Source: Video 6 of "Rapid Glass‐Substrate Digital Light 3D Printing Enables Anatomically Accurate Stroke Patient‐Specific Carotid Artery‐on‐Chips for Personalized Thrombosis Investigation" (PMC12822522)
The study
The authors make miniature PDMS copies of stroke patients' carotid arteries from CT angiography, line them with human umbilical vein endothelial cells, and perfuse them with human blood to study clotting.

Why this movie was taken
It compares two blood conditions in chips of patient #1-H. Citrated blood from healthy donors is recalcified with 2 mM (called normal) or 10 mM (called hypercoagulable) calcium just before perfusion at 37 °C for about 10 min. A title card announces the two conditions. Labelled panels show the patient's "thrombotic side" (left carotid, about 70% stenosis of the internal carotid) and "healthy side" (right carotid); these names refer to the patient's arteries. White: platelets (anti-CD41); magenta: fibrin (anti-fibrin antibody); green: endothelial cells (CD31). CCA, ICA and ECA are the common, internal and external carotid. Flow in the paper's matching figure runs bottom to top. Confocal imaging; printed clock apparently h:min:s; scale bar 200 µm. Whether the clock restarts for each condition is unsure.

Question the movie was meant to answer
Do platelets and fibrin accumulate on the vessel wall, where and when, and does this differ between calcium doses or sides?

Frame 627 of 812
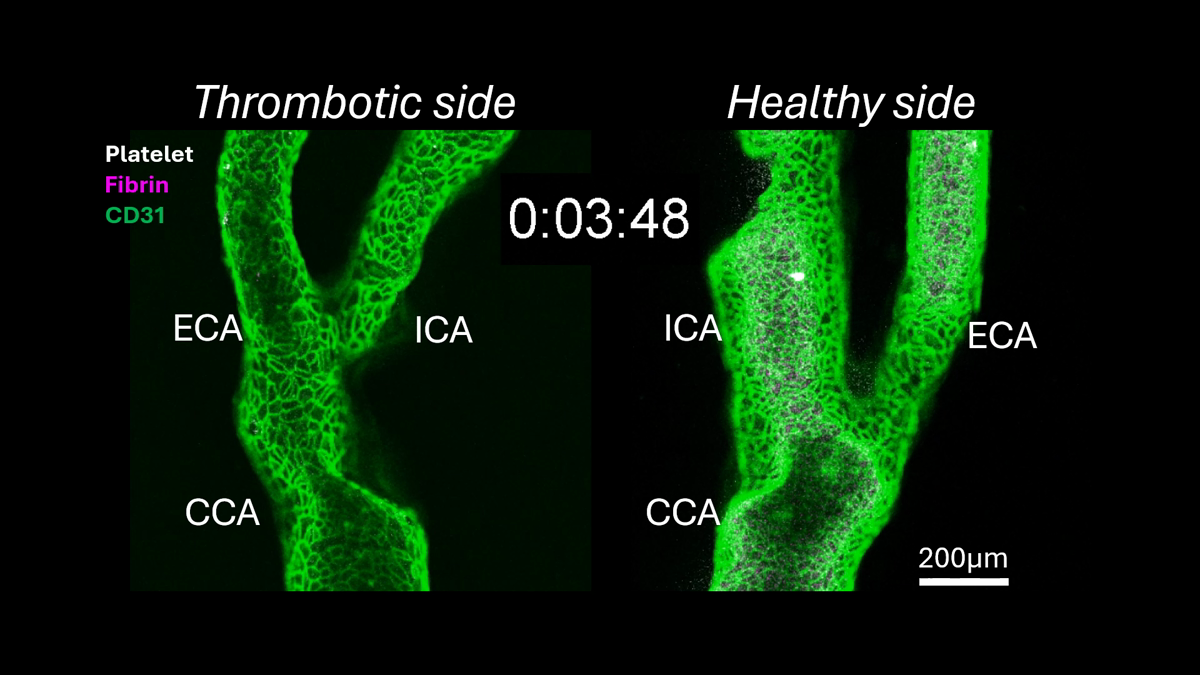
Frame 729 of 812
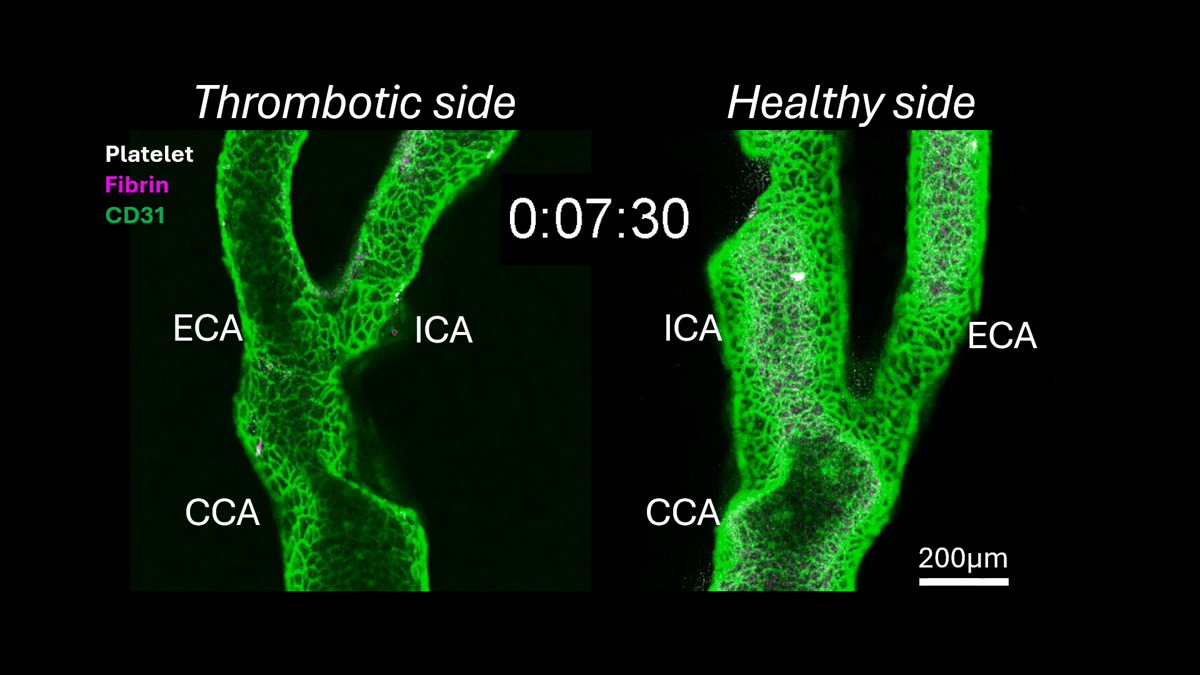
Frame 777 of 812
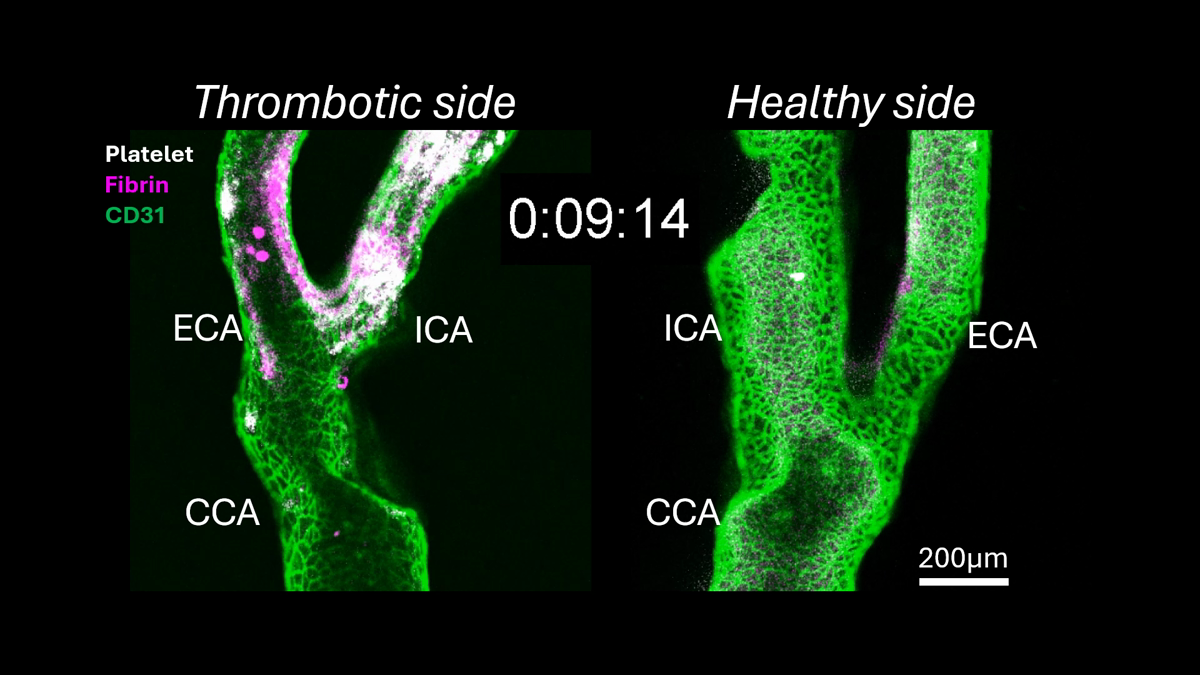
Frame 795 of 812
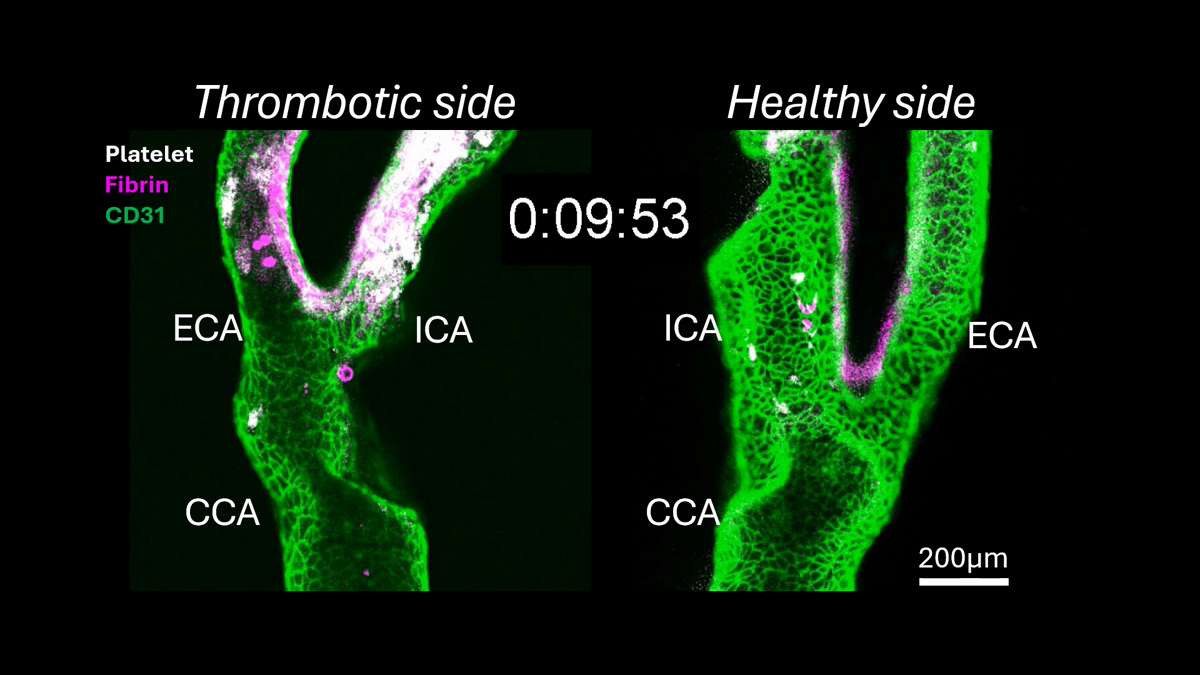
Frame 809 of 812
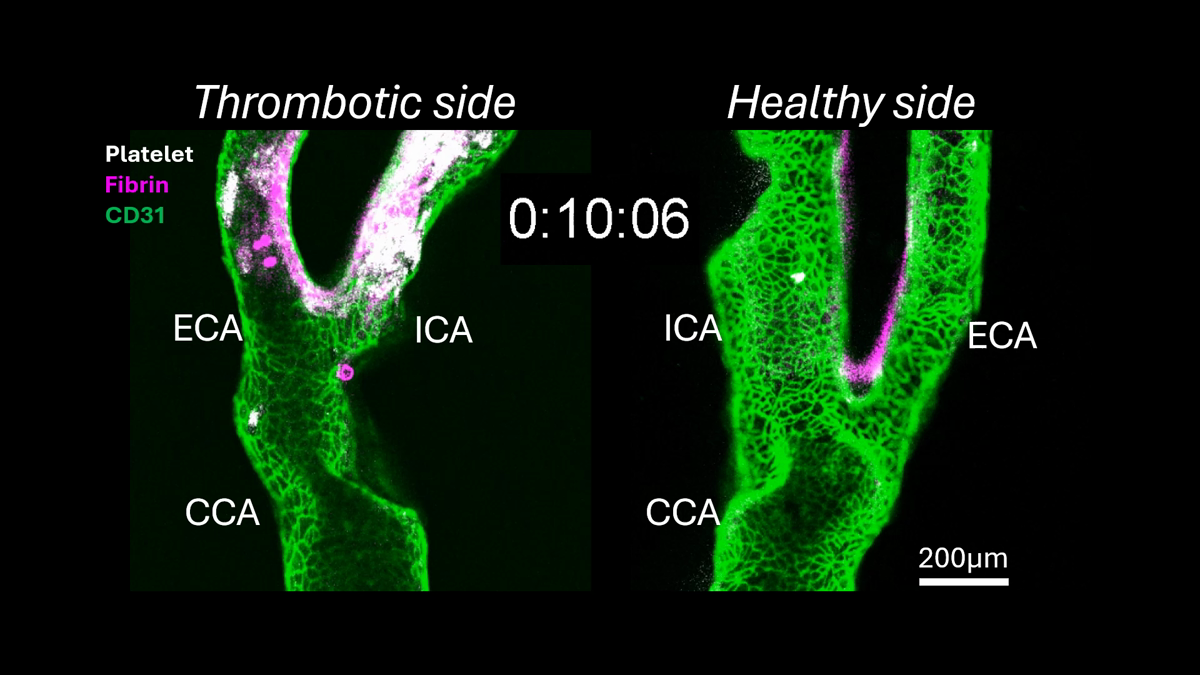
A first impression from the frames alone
One flow divider feeds two kinds of clot: platelet-rich in the internal carotid, fibrin-rich in the external carotid. Seen: from the same apex, deposits run up both inner walls. By 8:35 the internal carotid fills mainly with CD41 signal, while the external carotid's inner wall carries a wide fibrin band with few platelets. This split persists to 10:06 although both branches get the same blood from the same parent vessel. Known: high shear favours von Willebrand factor capture of platelets, and slower flow retains thrombin and favours fibrin. Inference: branch haemodynamics alone may choose clot composition, or the clot filling the internal carotid may itself change flow in its sister branch. Dense platelets could also mask or exclude the fibrin antibody.

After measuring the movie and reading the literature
Two artery branches clotted differently in one run
In one run of a chip copied from a patient's forked neck artery, one branch held a mix of platelets and fibrin and the other was coated mostly with fibrin, but two other images in the paper do not show this division and its flow map does not fit the idea that faster flow picks platelets.

The needed tests, replicate raw channels and measured flow in each branch, are not available, and two published stills of the same experiment do not show the reported split. What follows rests on one run.

In blood recalcified with 10 mM calcium, clot appears late on the divider between the internal (ICA) and external (ECA) carotid branches. The first reader saw a platelet clot in one branch and a fibrin clot in the other. The branch difference is real here, but its description needs correcting and its shear explanation is not supported.

The composite hides much of the answer. White means platelets, but magenta fibrin over green endothelium also turns white: 41-49% of the ICA's white pixels lay over bright CD31 before any clot. On pixels dark beforehand, the platelet share is 0.07 in the ECA and 0.38 in the ICA at frame 763, and 0.17 and 0.50 at frame 801. The direction survives every threshold and leak correction tried. The ECA is fibrin-dominated; the ICA is mixed. Total fibrin cannot be ranked between branches, because clipping makes different bounds disagree.

The history matters. The ICA filled first, with only a thin line on the ECA wall. Between 8:15 and 8:22, one update, more than half the ICA signal vanished, endothelium was visible again, and the ECA's fibrin band rose sharply. Drift and refocus do not explain it. The ICA then refilled. But a second abrupt loss, near 9:14-9:21, brought no rise in the ECA, so the coincidence stands at 1 of 2. At 2 mM nothing accumulated.

Does shear choose the clot? The paper's simulation, read by eye, puts the ECA almost entirely at the top of the shear scale and the ICA lower and patchier, the wrong order for a rule that high shear makes platelet clot. Nor did a filling ICA drive fibrin in its sister: fibrin came when the ICA cleared. Cause remains untested.

The healthy side leans the same way (0.12 versus 0.39), weakly, because its background changes as the difference grows. Against it, Figure 4a shows the ECA brightest for both labels, and the 3D scan in 4c shows both labels in both branches, with strong fibrin in the ICA mass.

The paper reports bifurcation clotting but no branch comparison in what I read. Shear-dependent platelet cover, fibrin cover without a shear trend, and unstable aggregates before fibrin stabilises them are already described in straight channels (PMC13453558). I judge this a new case of known, variable behaviour.

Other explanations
1) Local shear chooses composition (high shear gives platelets in the ICA), about 10%. For: platelet cover rises with shear in straight channels (PMC13453558). Against: the paper's chip-scale CFD, read by eye, colours the ECA almost wholly at the >=1000/s end and the ICA as a patchwork with lower values, the opposite ranking; Fig 4a has the ECA richest in both labels. Limit: the CFD is of a clean chip with zero-pressure outlets; shear in the clotted chip was not measured.
2) ICA filling or clearing changes flow in the ECA, about 10%. For: one coincidence of ICA loss and ECA fibrin rise. Against: the ECA stayed almost fibrin-free while the ICA filled; the second loss (f777-781) brought no ECA rise; no flow data.
3) An apex-anchored fibrin sheet swings from ICA to ECA, about 8%. For: same-step loss and gain, band continuous round the apex. Against: the ECA keeps growing afterwards (B 40 to 96); movement is unresolved between updates.
4) Display or imaging artefact as the whole effect, about 5%. For: clipping and magenta-plus-green=white exaggerate the ICA's platelet look. Against: the difference survives on matched dark pixels.
5) Antibody masking by dense platelets, about 2% as the whole cause; not tested. Against: Fig 4c shows strong fibrin in the ICA mass.

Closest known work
PMC12822522 (opened): source; same chips and labels, separate channels in Fig 4a,c; no branch comparison. Nearest other paper, PMC13453558 (opened in part): straight collagen and tissue-factor channel; more platelet cover at higher shear, fibrin cover without a shear trend, fibrin from about 6 min, and an unstable embolising phase in 6 of 16 clots at 3500/s before fibrin stabilises them. Same: mixed composition, timing, loss and rebuild. Differs: no bifurcation, endothelium or shear gradient. PMC6748893 (opened in part): fibrin core and platelet shell within one clot; no branches. PMC6627598, PMC12581891 (search abstracts only): stenotic channels; no two-branch comparison seen. What is left as new: a two-branch composition difference in one run, and one coincidence of ICA loss with ECA fibrin rise.

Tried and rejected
DB-dG over all pixels gave equal fibrin in both branches (72 vs 72); rejected as a composition test because green clips over bright CD31. Strict bound B-G (24 ECA, 7 ICA) rejected as a ratio because bright CD31 hides fibrin. Replaced by matched dark-CD31 pixels with leak and threshold sweeps. Drift, refocus and frame repeats as the cause of the 8:15-8:22 jump: not supported. Second loss event checked for the same coupling: absent. Video 7 as a control: no fibrin label. Figures were not available as files to measure, so Figs 2 and 4 were read by eye.

